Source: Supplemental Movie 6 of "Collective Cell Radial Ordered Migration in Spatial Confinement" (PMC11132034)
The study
The authors confine NIH3T3 mouse fibroblasts to micropatterned adhesive islands (fibronectin-coated, surrounded by a non-adhesive PLL-PEG coating), film them for days, and ask how spatial confinement and the cells' own properties together shape collective movement. Cells are treated with mitomycin to block proliferation.

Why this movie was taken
It is a test of whether self-secreted soluble chemical signals matter. Cells are on a circular pattern 400 µm in diameter, and about every 2 h the culture medium was slowly aspirated, mixed in a tube and gently returned, to disturb any chemical gradient. Single panel, grey transmitted-light (differential interference contrast) images; no fluorescent marker is visible in the frames seen. The protocol includes Hoechst nuclear staining, but no blue channel appears here. The printed clock (apparently h:min:s) runs from 00:00:00 to 60:00:00; about 361 distinct frames suggests roughly 10 min between frames. No scale bar is visible; the 400 µm circle gives the scale.

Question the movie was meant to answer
How do the confined cells move and distribute over the pattern when the medium is repeatedly stirred?

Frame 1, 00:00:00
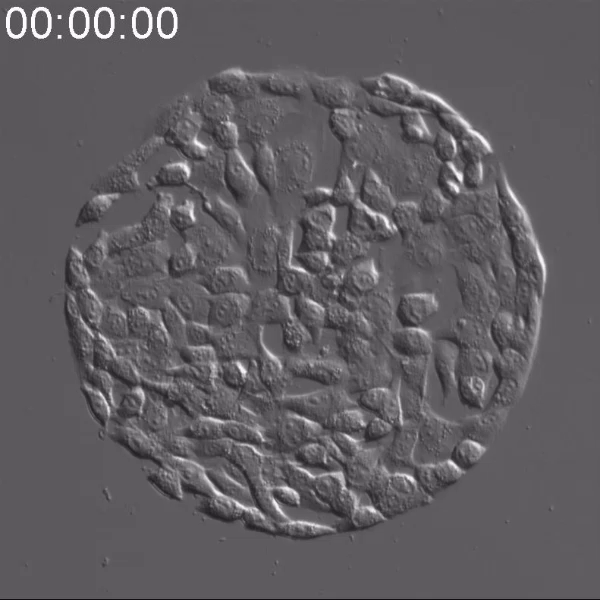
NIH3T3 fibroblasts here form a closed population on a 400 µm fibronectin disc. Their integrins grip the fibronectin, actin-driven protrusions extend the cell front, and actomyosin contraction pulls the body along. The PLL-PEG surround offers no foothold, so a cell reaching the edge must stop, turn or travel along it. In other cultures, fibroblasts adhere to one another fairly weakly and often repolarise after collisions, so order can arise from crowding, contact and boundary guidance. Mitomycin blocks division, so changes in local density should mainly reflect migration, spreading or cell loss.

The experiment asks whether secreted signals also guide the cells. Stirring about every 2 h should disperse a soluble gradient, though one could probably rebuild between mixings; matrix-bound cues and contact forces should largely survive.

At the start, the cells have attached and cover most of the disc without a sealed monolayer: bare adhesive gaps remain in the interior and near the rim. Many rim cells already lie stretched along the boundary, suggesting early edge guidance, while interior cells range from flat, broadly spread and polygonal to compact or spindle-shaped, with no single shared orientation. The rim looks well populated, but the centre is occupied too. One frame cannot reveal movement, so this is the baseline for any later redistribution.

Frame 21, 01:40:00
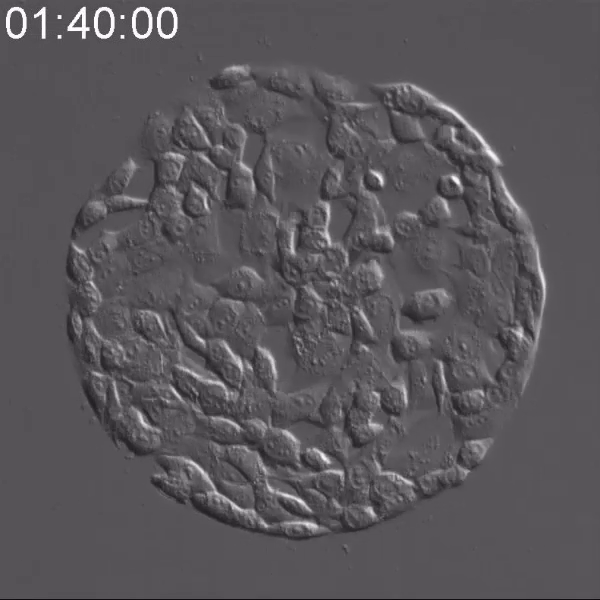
The fibroblasts are crawling and exchanging neighbours within the disc, but the population has not yet adopted a shared direction or flow. Each probably still pulls on its own adhesions, with its route set by contacts and free fibronectin. Below the centre, a spindle cell draws in its long thin process and becomes compact, as expected when contractility outpaces adhesion at one end. Beside it a granular cell broadens and flattens while bare substrate opens beneath, so space is being redistributed locally.

Most rim cells stay stretched along the boundary, supporting edge guidance, but the ring is not fixed: cells on the upper-left flank gather into an inward cluster, and the cell chain breaks at the lower left. Two cells in the upper-right interior have rounded up, which could mean weakened adhesion, early death or a division escaping mitomycin.

If mixing began at about 2 h, this rearrangement precedes it and does not yet test soluble signals.

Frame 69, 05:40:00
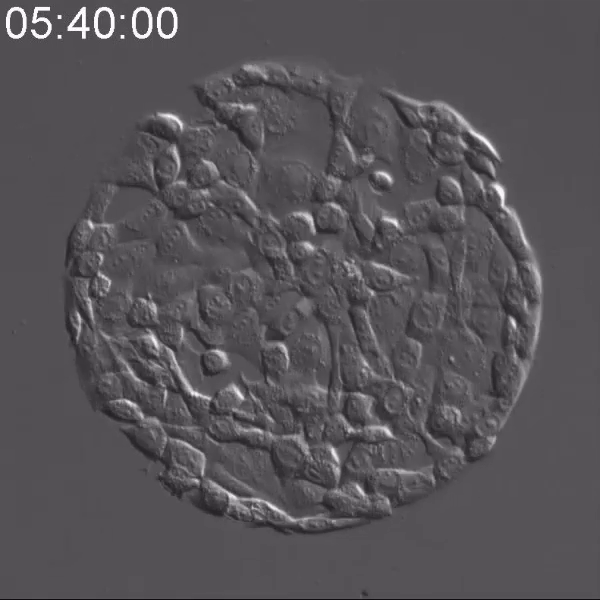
The fibroblasts form temporary local alignments, then many border cells recoil together in what is probably a medium exchange. In the lower-left interior, spindle cells draw together side by side, roughly parallel to the nearby edge, and later partly separate, leaving a thin strand beside open substrate by 05:40. Contact guidance and traction between neighbours probably pull them into line. Rim cells close the earlier lower-left break by 03:40, and thin cells cover much of the upper-left border.

The transmitted light dims abruptly at about 03:10 and 05:40, as handling the medium would make it do. Within the ten minutes to 05:40, the upper-left and top border cells pull back and thicken, exposing gaps, and a lower-left interior cell stands out as a ball. Actomyosin can shorten cells this fast once adhesions slip; shear or the brief loss of medium may have triggered it.

One upper-right cell remains round for these four hours, making ordinary division unlikely and poor attachment or decline more plausible. Below the centre, long cells now lie more radially, so there is still no disc-wide order or obvious rotation. Most of the rim stays lined, which fits contact and adhesive cues without excluding soluble signals.

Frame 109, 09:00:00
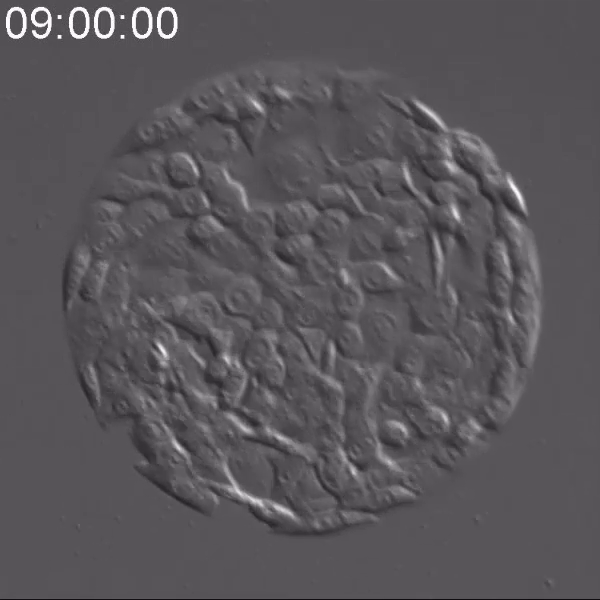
The fibroblasts are closing free space in the interior while the rim is rebuilt piece by piece. Left of and below the centre, the gap around a rounded cell fills as neighbours extend into it and that cell apparently spreads again, suggesting that rounding can be reversible.

The upper-left border fills early, probably because protrusions recover exposed fibronectin. The lower-left chain breaks by 06:20, leaving a bright, compact cell beside the opening until at least 07:20; by 08:00 it is no longer clearly round, having respread or gone. A long cell later bridges part of this edge, but notches remain, as expected if tension between neighbours outpaces local adhesion.

On the right flank, cells now lie in two nearly parallel rows, so alignment reaches inward from the edge, probably through contact. There is still no disc-wide rotation. The persistent upper-right round cell shrinks to a faint mound at 08:30–08:40 and is gone by 09:00, so it has flattened, died or been lost. Softer focus from 07:40 makes general flattening unreliable.

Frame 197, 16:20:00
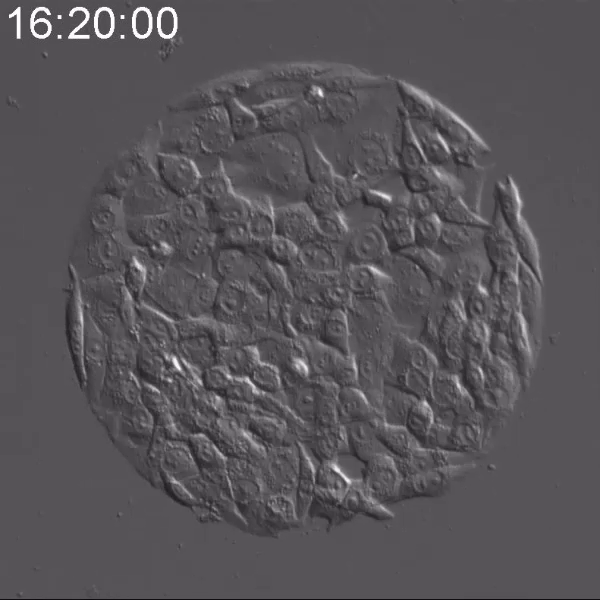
The fibroblasts keep reclaiming exposed fibronectin, but tension reopens the boundary elsewhere. At the lower left, a small dark spindle that sat on the edge above the break at 09:00 glides counterclockwise along the rim by roughly 110 µm by 16:20, about 15 µm/h, a direct sign of edge guidance. With its neighbours it seals most of the break by 11:20, and the open pocket behind fills by 12:40 with broad, closely packed cells, replacing the earlier long strands.

The light dims abruptly near 10:10 and 12:30, probably at medium exchanges. A small notch opens at the upper left by 12:40. The upper-right rim is continuous until 12:40 but has parted by 14:00, and the gap persists. Tapered cells flank it, and a thin, taut strand spans its inner side, suggesting that contractile cells pulled apart faster than neighbours could re-adhere. Shear from returning the medium could also have helped.

On the right flank, the two-row alignment loosens into a mixed band of rounder and stretched cells. A round cell there at 12:40–14:00 is no longer evident by 16:20. Local alignment is therefore temporary, with no clear disc-wide rotation, and rim occupancy survives these disturbances, though unevenly.

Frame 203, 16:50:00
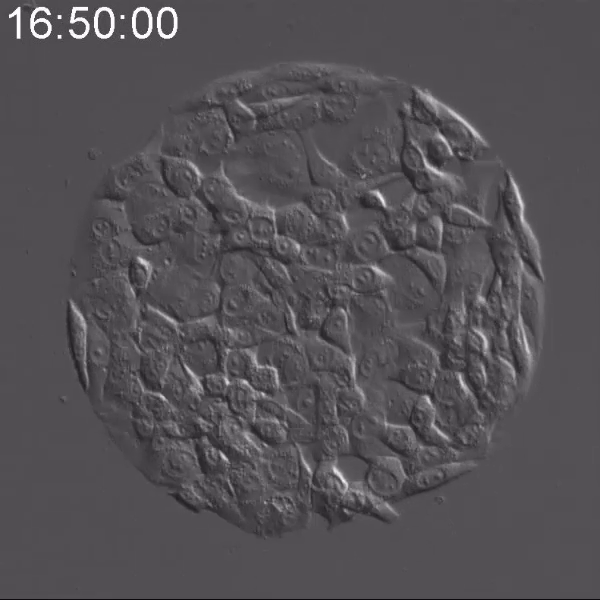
Most fibroblasts keep their grip through what was probably a mixing step, but a few at the rim let go. Between 16:20 and 16:30 the transmitted light dims and several small bright bodies lying on the sheet, including one below the centre and one near the top rim, vanish together and do not return. These were probably loosely held dead cells or fragments washed off by the moving medium, since independent respreading is unlikely to be so synchronous. Most spread cells beneath stay put, as integrin-anchored cells should.

In the next ten minutes, by 16:40, the spindle on the left rim snaps in its upper end by roughly 30 µm while its lower end holds, becoming shorter and thicker. In the same step, cells inside the upper-right gap become more compact, and the gap stays open. Recoil this fast and this closely timed suggests that adhesions failed under stored actomyosin tension, with the exchange probably helping, rather than ordinary slow crawling.

No collective turn or inward shift follows within this half hour, which is too short to exclude soluble guidance.

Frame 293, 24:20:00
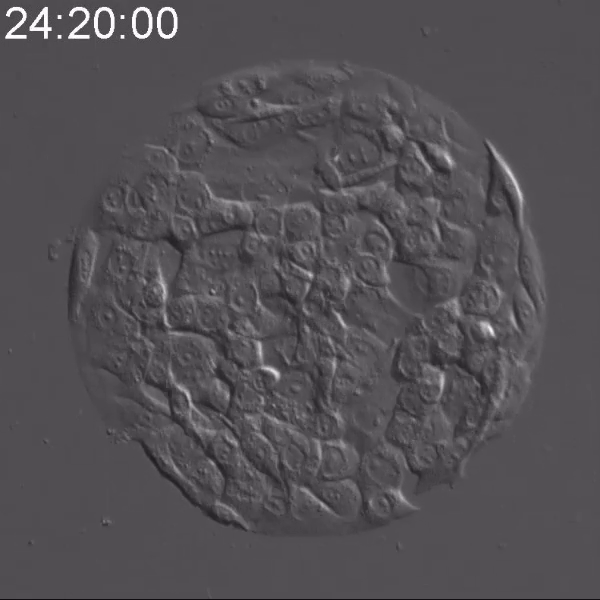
The fibroblasts are still trading contacts and rebuilding the boundary. At the lower left, the compact cluster loosens from about 19:20 into broader and longer cells, many lying parallel to the nearby rim. The outermost cells there form a taut chord inside the disc edge, probably because actomyosin tension is carried between a few strong anchorages.

Along the bottom, neighbours pull apart into a wedge-shaped cleft, plain at 21:50, then largely reseal it by 23:00; a notch remains farther right. The upper-right opening is mostly covered by thin, flat cells by 24:20. A rounded upper-left cell, brightest at 19:20, is no longer evident by 20:40; respreading, loss or division are all possible.

The left-rim spindle, probably the same cell, glides clockwise by about 60 µm, whereas the tapered right-rim cell advances counterclockwise. Edge guidance thus constrains the path without imposing a common direction. Rim occupancy persists through several scheduled mixings, favouring adhesion and contact cues, though the interior remains well populated.

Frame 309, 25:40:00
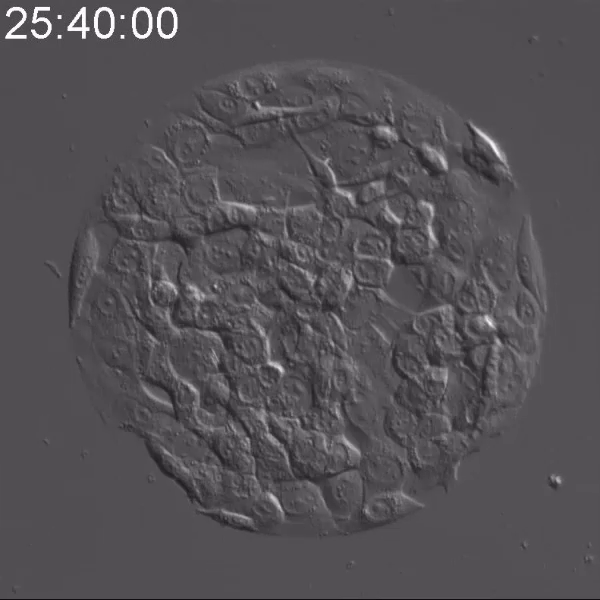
The right-rim fibroblast is completing a contractile crawling step. By 25:00 its front has pushed counterclockwise while its tail stretches behind; by 25:20 the tail has withdrawn, leaving a shorter body. A second compact cell lies against its inner side, so part of the apparent thickening comes from the two cells overlapping. The front gains roughly 20–25 µm over the interval, and a space opens between this pair and the pointed rim cell behind it, so they are not moving as a linked train. Adhesions at the rear probably let go once actomyosin tension exceeded their hold. The left-rim spindle, which had glided clockwise, now barely moves, so edge travel is intermittent as well as uncoordinated.

In the upper interior, a blunt cell becomes tapered from 25:00 and gains a thin process reaching toward the top, either a new protrusion or a strand left by retraction. Right of centre, two neighbours compact against a straighter shared border, probably under tension. The lower-left chord loses its continuity near its lower end. These changes are local, with no common turn or inward flow visible over so short a time.

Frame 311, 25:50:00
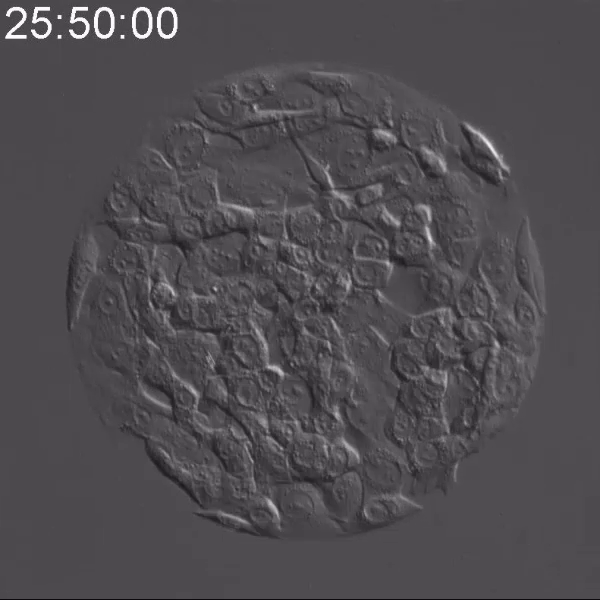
The fibroblasts appear to be riding out another medium exchange, and their integrin adhesions hold the population in place. The particles scattered over the non-adhesive surround disappear together within ten minutes. So do bright bodies on the sheet, most clearly one on the right flank, where the outlines of spread cells are now visible. Moving fluid probably swept away debris and loosely attached or dying cells. A slight focus change sharpens the nuclei and could hide some particles, but hardly accounts for so many vanishing at once.

The anchored cells barely shift: both side-rim spindles keep their positions, the paired cells right of centre retain their straight border, and even the thin strand along the bare pocket beside them survives. Near the bottom rim, one cell seems narrower, perhaps from local contraction.

Flow thus removes what is weakly held without immediately reorganising the sheet. Any response to lost soluble cues would need longer to appear.

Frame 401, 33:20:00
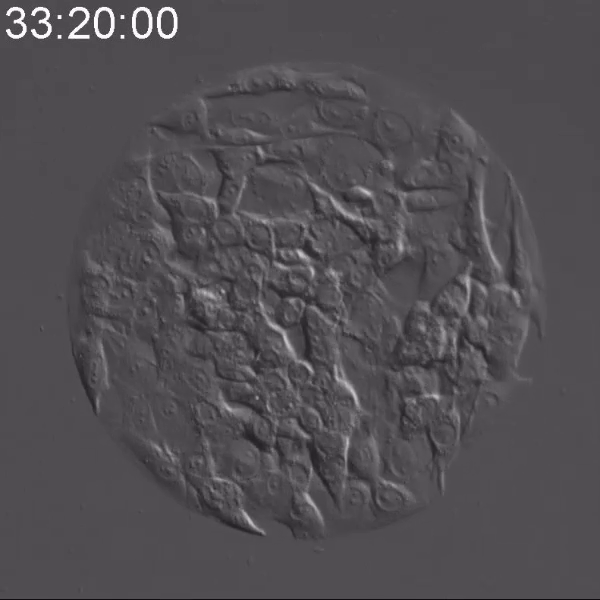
The fibroblasts are sorting into thick, contracted clumps separated by thin, widely spread cells, and the population now shows a slow common turn. From about 27:00 cells on every flank creep counterclockwise, at roughly 2–3 µm/h on average, well below the 6 µm/h or so at which cells move individually, while also drifting inward at about 1.5 µm/h. The turn is probably too slow to see in neighbouring frames, and may arise from contact and chance alignment of traction along the edge.

The left-rim spindle joins it, sliding counterclockwise by about 80 µm, mostly after 28:20, and undoing its earlier clockwise glide. The edge therefore fixes its track but not its direction; contact or spontaneous repolarisation could have turned it. The compact upper-right rim cell stretches along the edge by 27:00. Farther along the right flank, two long spindles lie nearly parallel by 33:20, and cells near the top run in stacked arcs along the boundary, so edge alignment again reaches inward.

Right of centre, cells gather into a raised cluster, clearest from 32:00, probably through contractility and mutual adhesion. Its outer neighbours end in tapered spurs, with the lower-right border cutting inside the disc edge between them, as expected under tension between a few anchorages.

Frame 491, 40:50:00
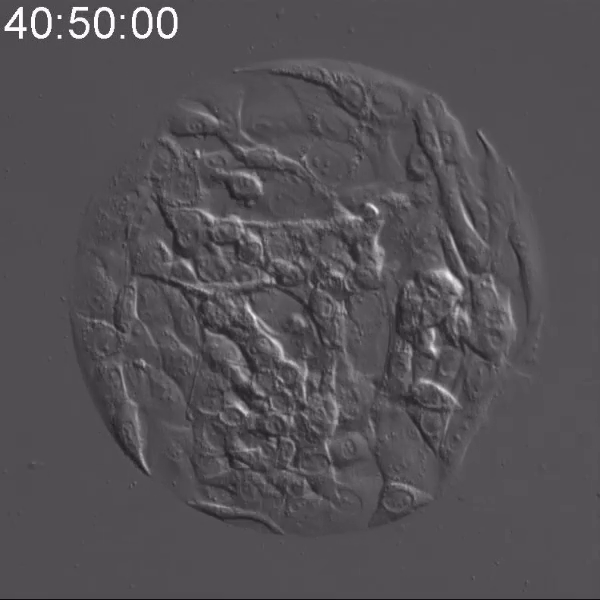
The interior fibroblasts are pulling together into thick cords, leaving flat or cell-free lanes between them. A loose central patch parts from 34:40 into an oblique left arm and a vertical column, joined above by a band whose upper border becomes long and straight by 40:50. From 37:00 a thin cable spans the left side. Actomyosin tension passed through cell contacts probably drives this condensation. In the opening pocket, a granular cell shrinks to a bright ball by 35:50 and is only a faint mound at 40:50, probably a dying cell.

The right-hand cluster compacts into a taller mound, mostly after 37:00. Along the upper-right flank, spindles align into a long bundle, while the stacked arcs at the top break up.

The left-rim spindle keeps gliding counterclockwise, about 70 µm at a steady pace, and the bottom notch closes as a thin cell lies along the edge. The slow counterclockwise creep of the previous hours fades to about 1 µm/h on average: it stays clear on the left and lower-left flanks, at around 4 µm/h, but is weak or absent at the top and bottom. The common turn is therefore temporary. Clumping and edge guidance persist through several scheduled mixings, favouring mechanical and contact cues.

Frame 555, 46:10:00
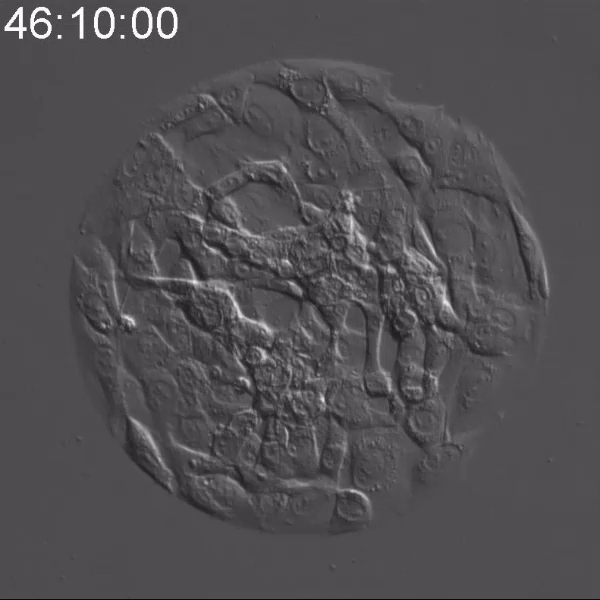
The interior fibroblasts are joining their separate clumps into one branched network, probably as actomyosin pull through cell contacts draws neighbours together. The central band and right-hand mound approach from 43:30 and are in close contact by 46:10. The mound loses height as it lengthens, so clumping is partly reversible. Thin processes still run down from the joined mass to cells below, probably as anchored, tension-bearing tethers. The band's straight upper border bows inward after 44:20, while a separate cord arches above it around a flat or cell-free lane, suggesting that tension has been rerouted.

The upper-right spindle bundle breaks up into flatter cells, and a notch opens in the nearby rim by 43:30 and persists. The left-rim spindle continues counterclockwise, but slower, by roughly 25 µm, while a bottom-rim cell travels clockwise by about 40 µm, so the two approach each other. Edge guidance still sets the track but no common direction. Network formation through repeated scheduled mixing fits contact mechanics, without excluding soluble cues.

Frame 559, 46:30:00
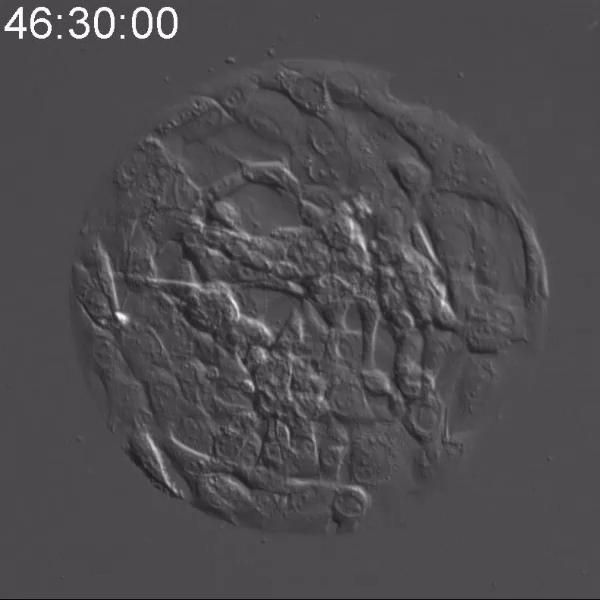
The fibroblasts probably go through another medium exchange here, and this time the rim seems to respond: the transmitted light dims sharply at 46:20 and particles appear over the non-adhesive surround near the upper-left rim, the largest clump being gone ten minutes later. On the left flank, the thin taut line running down to the lower-left rim spindle is lost by 46:20. The spindle's upper end then recoils by roughly 10–15 µm while its lower end barely shifts, leaving a narrower cell with a ragged outer margin. Its upper adhesion or tether probably failed under actomyosin tension, perhaps helped by shear, and the fringe may be retraction fibres.

Inside the left flank, a bright compact body at the lower end of a thin process, already present before the exchange, smooths into a bead by 46:20, more like a contracting cell end than a newly dying cell. The bottom-rim cell also draws in its outer edge.

The interior network and most tethers hold, so its contacts and anchors withstand the disturbance. Softer focus at 46:30 makes the smoother upper-right notch uncertain. Twenty minutes is too short to judge a soluble-cue response.

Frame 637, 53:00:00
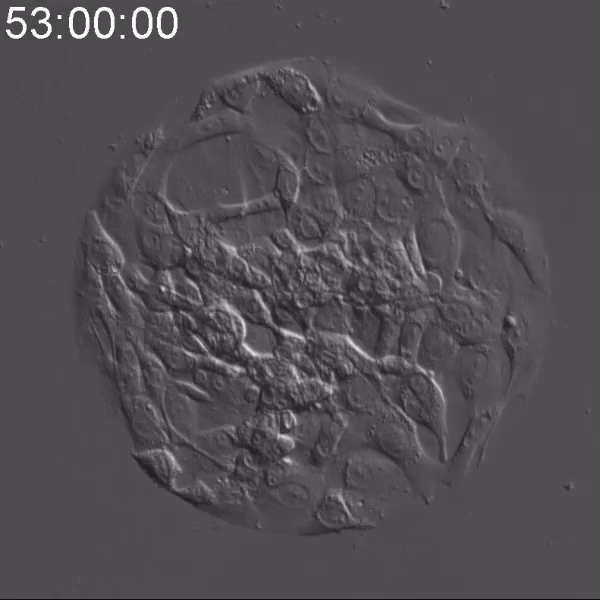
The interior fibroblasts are consolidating their network and widening the lanes around it. The central band and right-hand mound merge by 53:00 into one lower mass crossing the middle, so height is lost as clumps fuse. Beneath, the open lane narrows to a small window. A process rising from the lower clump thins into a straight strand by 49:40, thickens by 50:50 and tilts over; a new cord later runs toward the lower right, ending in a tapered cell. Tethers are probably remade as traction changes.

At the upper left, cells withdraw around 49:40–50:50, leaving a broad flat or cell-free pocket bounded by curved cords, and a break in the nearby rim. Long cells meanwhile line up along the left flank, renewing edge alignment.

The former left-rim spindle, carried by its long counterclockwise glide to the lower-left boundary, stalls there and compacts. A different tapered cell on the left flank above it edges clockwise by about 30 µm, and the right-rim cell, probably the same one as before, shortens and slips clockwise. Edge travel thus stays uncoordinated over the disc. Continued clumping through roughly three more scheduled mixings favours contact and tension without excluding short-lived soluble cues.

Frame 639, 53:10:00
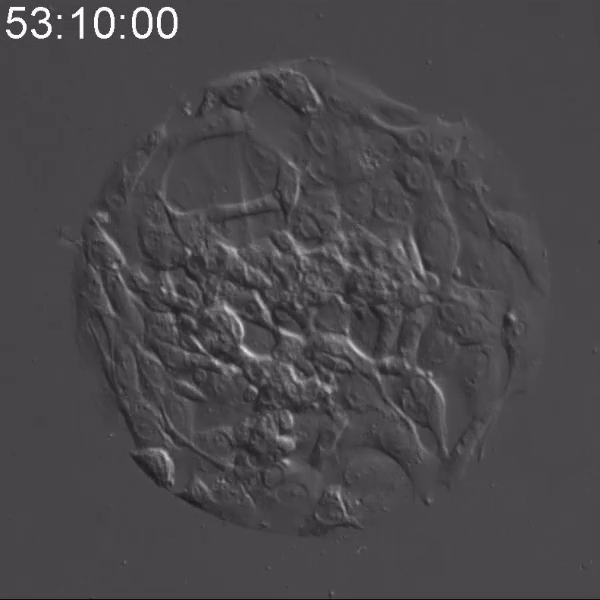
The fibroblast network probably withstands another medium exchange while weakly held material is swept off. The transmitted light dims, particles over the non-adhesive surround change places, and the granular patch on the flat cells right of the upper cords shrinks to a small remnant within ten minutes. The fused central mass, its small window and the cords around the upper-left pocket stay put, so integrin anchorage and cell contacts again outlast the disturbance.

The rim responds locally. At the lower left, the compact boundary cell, which is the spindle that had glided down from the left rim, draws in its trailing end and thickens, opening a space toward its neighbour, and the bottom-rim cell shortens its tapered process. Both probably lost local adhesions under actomyosin tension, perhaps aided by shear. Wispy material now projects beyond the rim beside the upper end of the tapered left-flank cell, either debris or a detached process.

The focus has shifted, so blurred nuclei and the sharper lower-right cord need not mean cells changed shape. Ten minutes cannot reveal a response to lost soluble cues.

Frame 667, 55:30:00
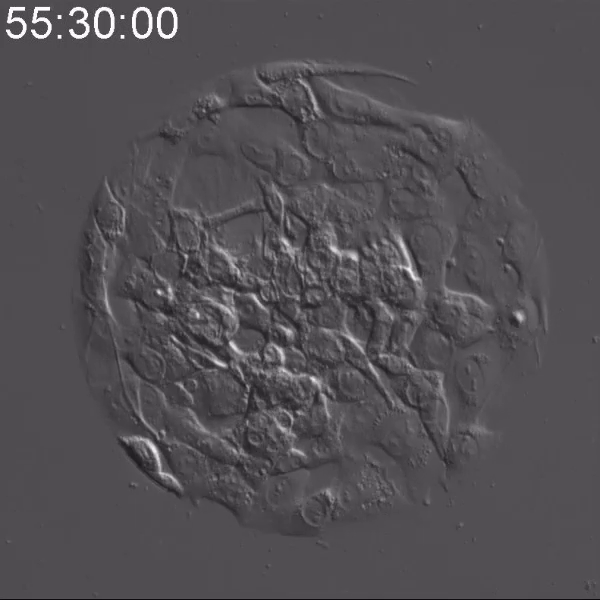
The fibroblasts are still pulling their clumps together while neighbours reclaim the ground left open. Below the centre, two granular clumps fuse by 54:20 as a smooth pocket opens to their left. Flat cells largely fill it by 55:30, probably by spreading into exposed fibronectin. In the upper-left pocket, the lower cord thins and tilts, the arch above fades, and a flat cell enters from the right, so these tethers are again temporary.

At the rim, a slender process or thin cell emerges from the top edge after 53:40 and advances clockwise by about 50 µm, tracing the adhesive boundary. The tapered left-flank cell also advances clockwise, by roughly 30–35 µm, as the flank bundle gives way to a long, thin strand. The compact lower-left cell, the former left-rim spindle, creeps about 20 µm the same way, trailed by a slender process that may be its own tail or its neighbour. Three cells sharing a direction is suggestive, but the right-rim cell instead loses its long tail, leaving a bright, compact body, and a bottom-left notch opens. There is still no sustained disc-wide rotation.

